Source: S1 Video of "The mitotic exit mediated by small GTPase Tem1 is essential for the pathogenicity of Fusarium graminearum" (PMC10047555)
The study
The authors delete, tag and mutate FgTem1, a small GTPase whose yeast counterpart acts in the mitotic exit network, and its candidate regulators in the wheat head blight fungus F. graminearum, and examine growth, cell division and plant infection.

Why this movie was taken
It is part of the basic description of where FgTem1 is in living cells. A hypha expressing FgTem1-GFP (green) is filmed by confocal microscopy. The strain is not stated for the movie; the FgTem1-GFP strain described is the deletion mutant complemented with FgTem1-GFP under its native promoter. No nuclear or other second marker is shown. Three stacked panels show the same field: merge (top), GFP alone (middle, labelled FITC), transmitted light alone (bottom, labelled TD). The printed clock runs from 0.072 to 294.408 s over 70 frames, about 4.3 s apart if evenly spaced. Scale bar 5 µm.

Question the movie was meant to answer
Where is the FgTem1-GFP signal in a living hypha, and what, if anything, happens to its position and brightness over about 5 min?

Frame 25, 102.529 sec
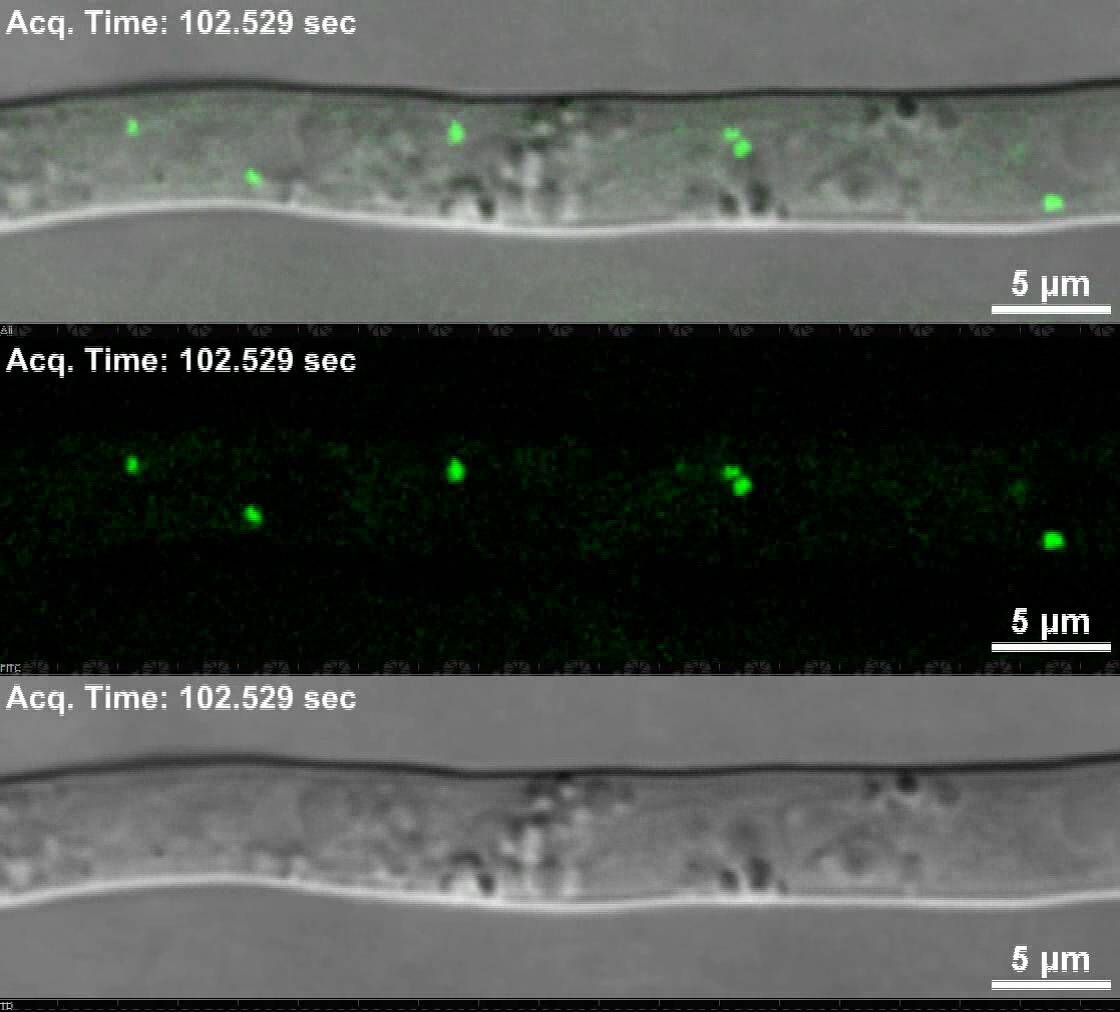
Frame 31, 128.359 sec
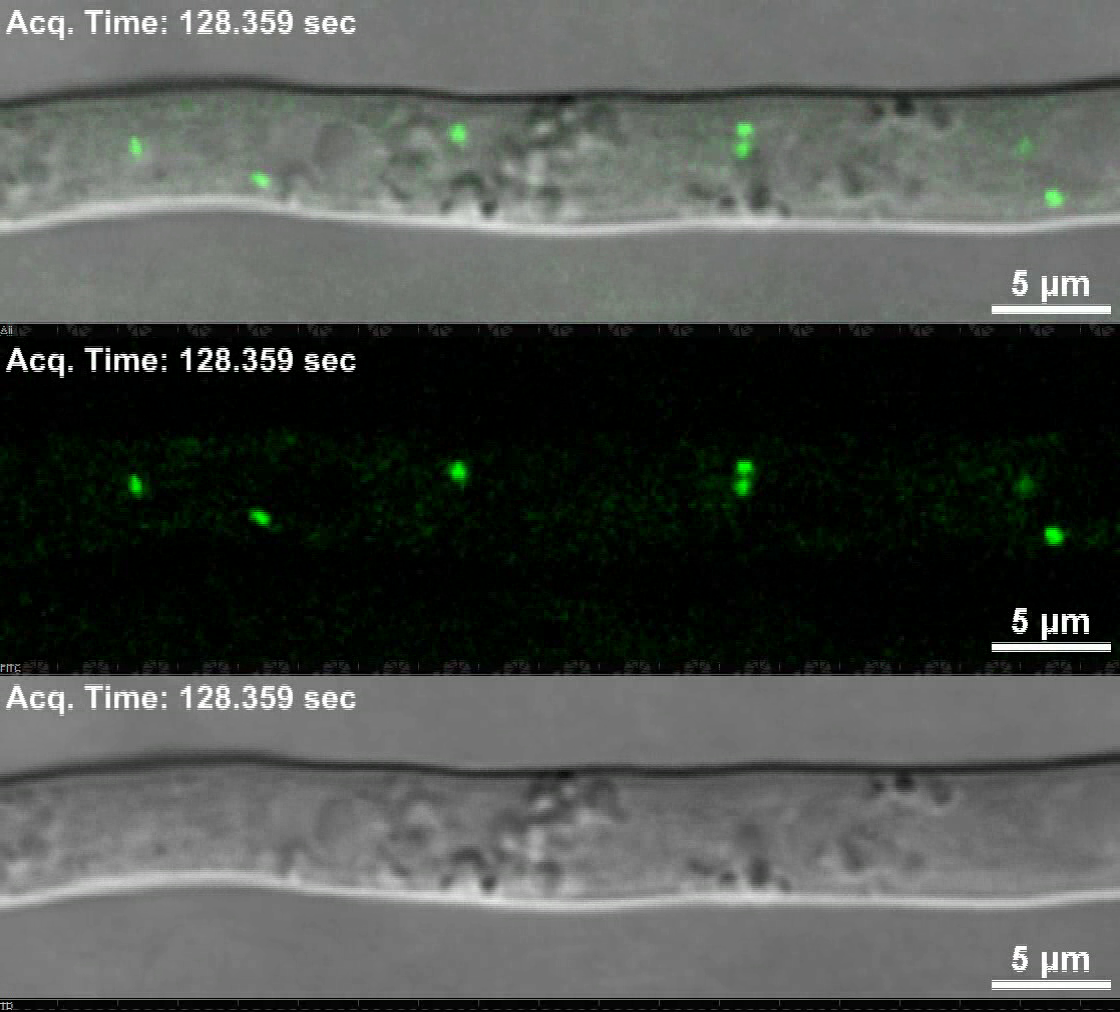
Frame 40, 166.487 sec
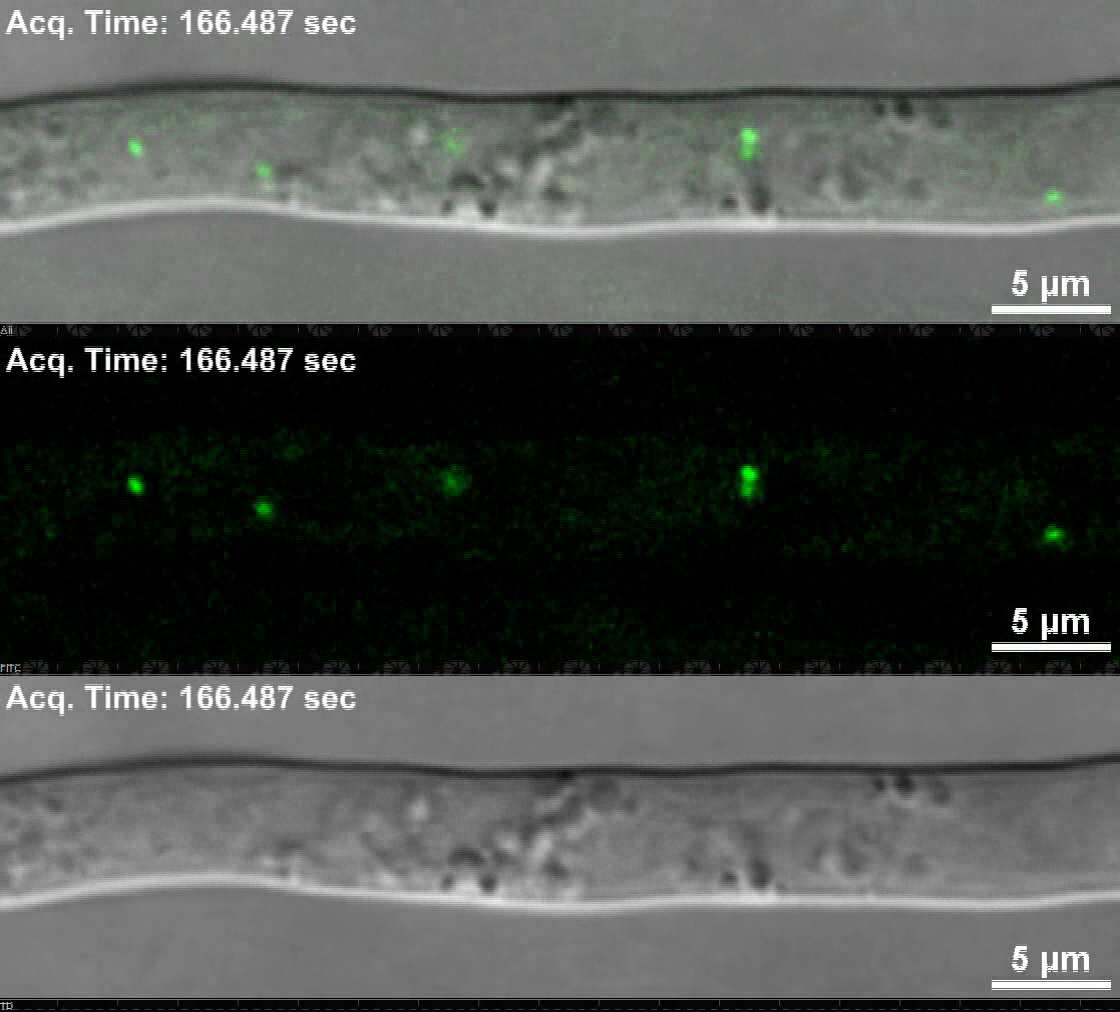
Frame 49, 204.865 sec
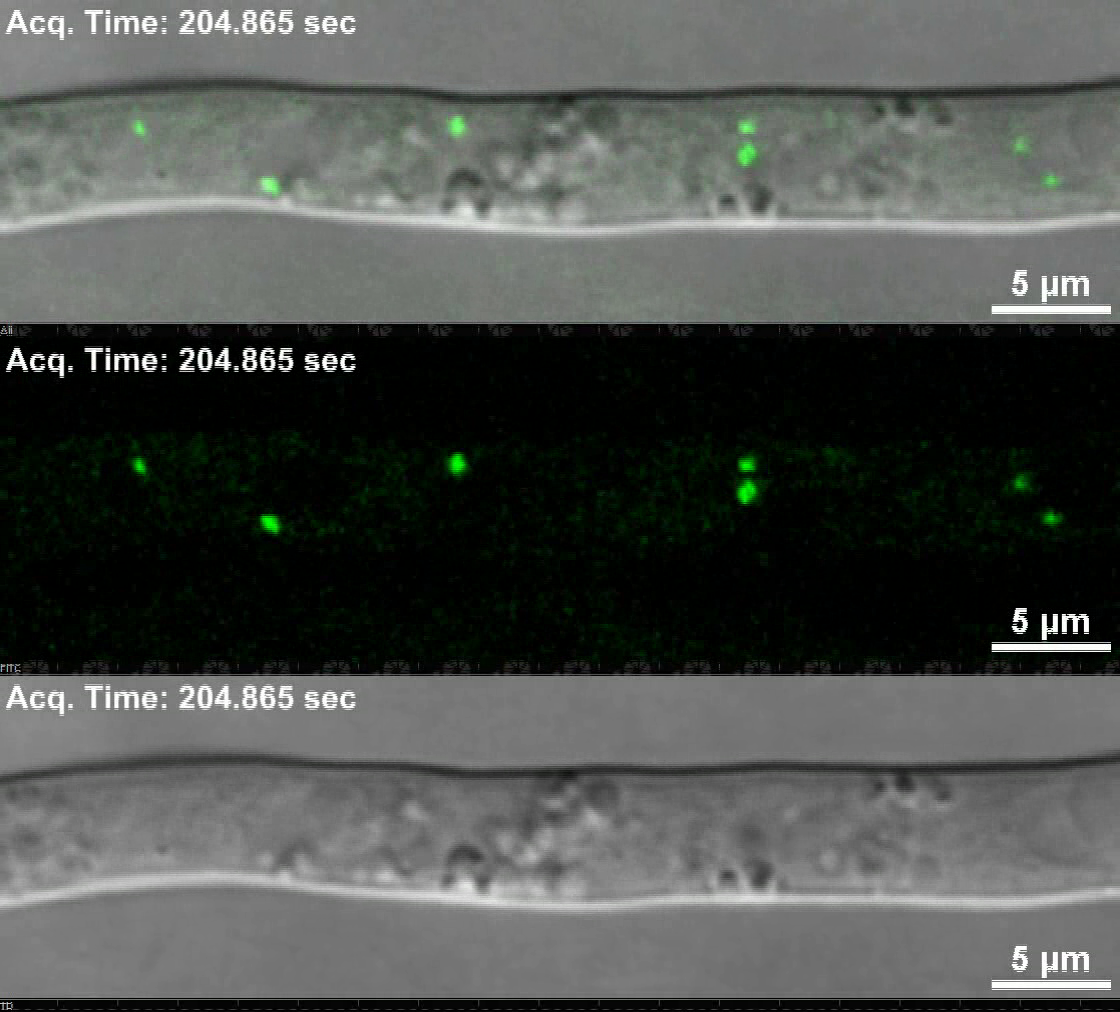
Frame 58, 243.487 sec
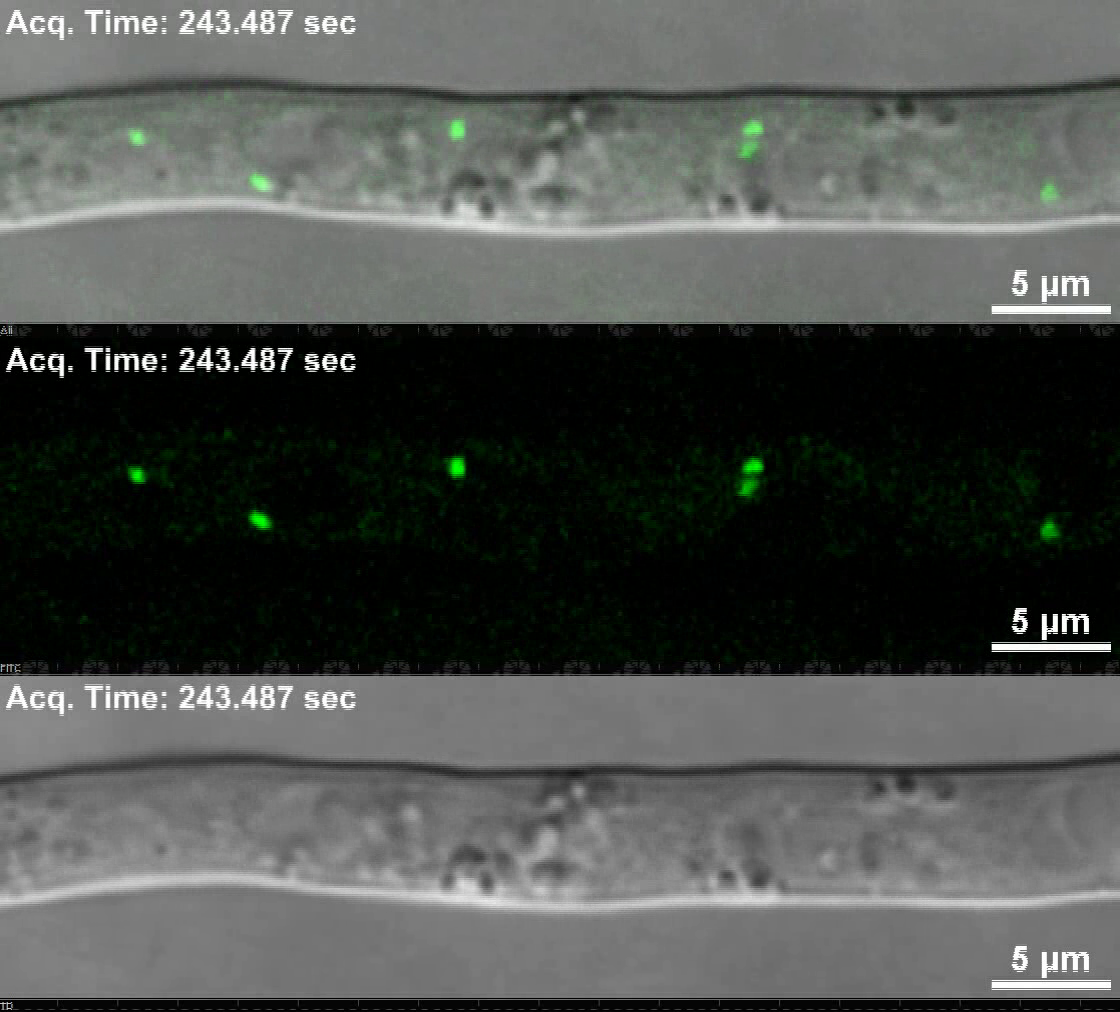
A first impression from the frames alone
The two FgTem1 bodies of the fourth focus swing through about a right angle and back as a linked unit. Seen: the pair lies along the hypha to about 94 s, is oblique by 98-102 s and crosswise by about 119-128 s. It rocks around that position for roughly two minutes, then passes back through oblique (260 s) to nearly axial (265 s) and looks single from 269 s. The second turn retraces the first rather than completing a full rotation. Established: astral microtubules and dynein move spindle pole bodies and nuclei in other fungi. Inference: a linked pair (duplicated poles on one nucleus, or a short spindle) is torqued by alternating cortical or cytoplasmic pulls. The return argues against free tumbling. The notes treat this as tilt and do not ask whether the crosswise orientation is a preferred, held state. One instance in one optical section.

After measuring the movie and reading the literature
Paired Tem1 spots turn crosswise, partly return
In one living Fusarium hypha, one close pair of Tem1-GFP dots (probably two spindle poles of one nucleus) turned from lengthwise to crosswise in about 25 seconds, stayed near crosswise for about two minutes, then began to turn back before one dot was lost from view.

FgTem1 marks spindle pole bodies in Fusarium graminearum: the source paper shows it at the nuclear edge and overlapping the pole marker FgAlp6. One of about six foci in this movie is a close doublet. Everything below is therefore one pair in one hypha, and no other movie of the paper carries a pole marker.

Two parts of the first reader's claim did not hold. The resolved return to lengthwise is not seen: the axis retraces to 147 degrees at 265 s, then two dots cannot be told from one, since a simulated single dot gives equally small fitted separations. The 'linked unit' is unproved: the dots' positions covary at 0.66-0.69, but one of them covaries at 0.81 in y with a far-off focus. Only their step-by-step motion across the hypha (0.62, controls up to 0.42) favours a link. Projected spacing varies from 0.49 to 1.19 um in frames 20-62.

The first turn is real. The field is still and no frames repeat. The pair lies near 4 degrees in frames 1-7 and 1 degree in frames 20-23, then turns about 80 degrees in 26 s through resolved intermediate angles. Fit errors are 1-5 degrees. It then stays near crosswise from 120 to 248 s, SD 7.5 degrees, with one excursion to 61 degrees. Whether it is held there is open: free drift at the same step size would look this steady in 6-11% of runs. One fixed step size never gave both the hold and the fast turn in 20,000 runs, but that test was chosen after seeing the data.

At the end the pair's signal falls by over a third, while three of four other foci and the cytoplasm change by about 10% or less. I infer that one dot left the section.

The best account is two poles on one nucleus, reoriented by nuclear movement and tilt. A GFP-poor area, probably the nucleus, seems to shift during the turn, enough for about half of it, but that estimate is unstable and does not reverse on the return. Nuclei in wild-type S2 pass one another crosswise, so two neighbouring nuclei remain a rival. Microtubule pulling is untested.

Fig 2G already prints the first turn; the text says only that FgTem1 is dynamic and varies between poles. Budding yeast spindles are known to rotate and retract. What remains is a single long crosswise episode and a partial reversal: a modest new case of a familiar movement.

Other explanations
(1) Poles of two neighbouring nuclei sliding past each other, about 0.2. For: in wild-type S2, touching nuclei go from lengthwise to crosswise and apart; failed linkage control. Against: 0.5-1.2 um spacing in a stationary hypha; only one dark area resolved beside the dots.
(2) Focus and tilt alone creating an apparent rotation, about 0.1. For: dimming in frames 8-19 and 62-70, variable separation. Against: intermediate angles resolved in frames 23-28 and 60-62.
(3) Two independent bodies drifting near each other, about 0.1. For: weak covariation against controls. Against: y-step correlation 0.62 and persistent closeness.
Cause (a separate question): microtubule or dynein pulling versus cytoplasmic drag or organelle crowding. The near-monotonic 80 deg in 26 s fits pulling, but nothing in the movie separates these; about 0.35 for pulling.
Also: stage drift, repeated frames, saturation and fit noise rejected; bleaching rejected for the final dimming. A turn through z after 269 s is not excluded.

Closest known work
PMC10047555 (opened): the same event, first turn in Fig 2G, undescribed. Nearest other paper opened: PMC3983083, budding yeast: astral microtubules pivot about the poles; spindle movements into the bud, sometimes followed by retraction, can be translation, rotation or both. Same: pole pair reorients and reverses. Different: tubulin labelled, mutants tested, bud axis, no hypha. Left as new: only that one pole pair in a Fusarium hypha stayed near crosswise for about two minutes and then partly reversed. PMC4450052 and PMC13157382 (abstract openings only): Tem1 in budding yeast poles; MoTem1 in Magnaporthe. Work on Ashbya, Neurospora, Ustilago and Fusarium solani pole or spindle movement is recalled, not read; four guessed identifiers were not in the open collection.

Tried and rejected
Position covariation as proof of a link: failed its control. Hold as proof of restraint: 6-11% under a random walk with hold steps; 0.3% if steps from the turns are included, but that step size is inflated by the turns themselves. A pair staying tangent to a rolling nucleus: nucleus direction turns about 40 of 85 deg and does not reverse; unstable. First hole search jumped to the search-box corner in two windows and was replaced; the 22-px disk in a check also jumped. Bleaching as cause of the final dimming. Other close doublets: none; four of the five other tracked foci have median elongation 1.17-1.26 and one 1.31, against 1.88; the right-hand dots are about 2.3 um apart.

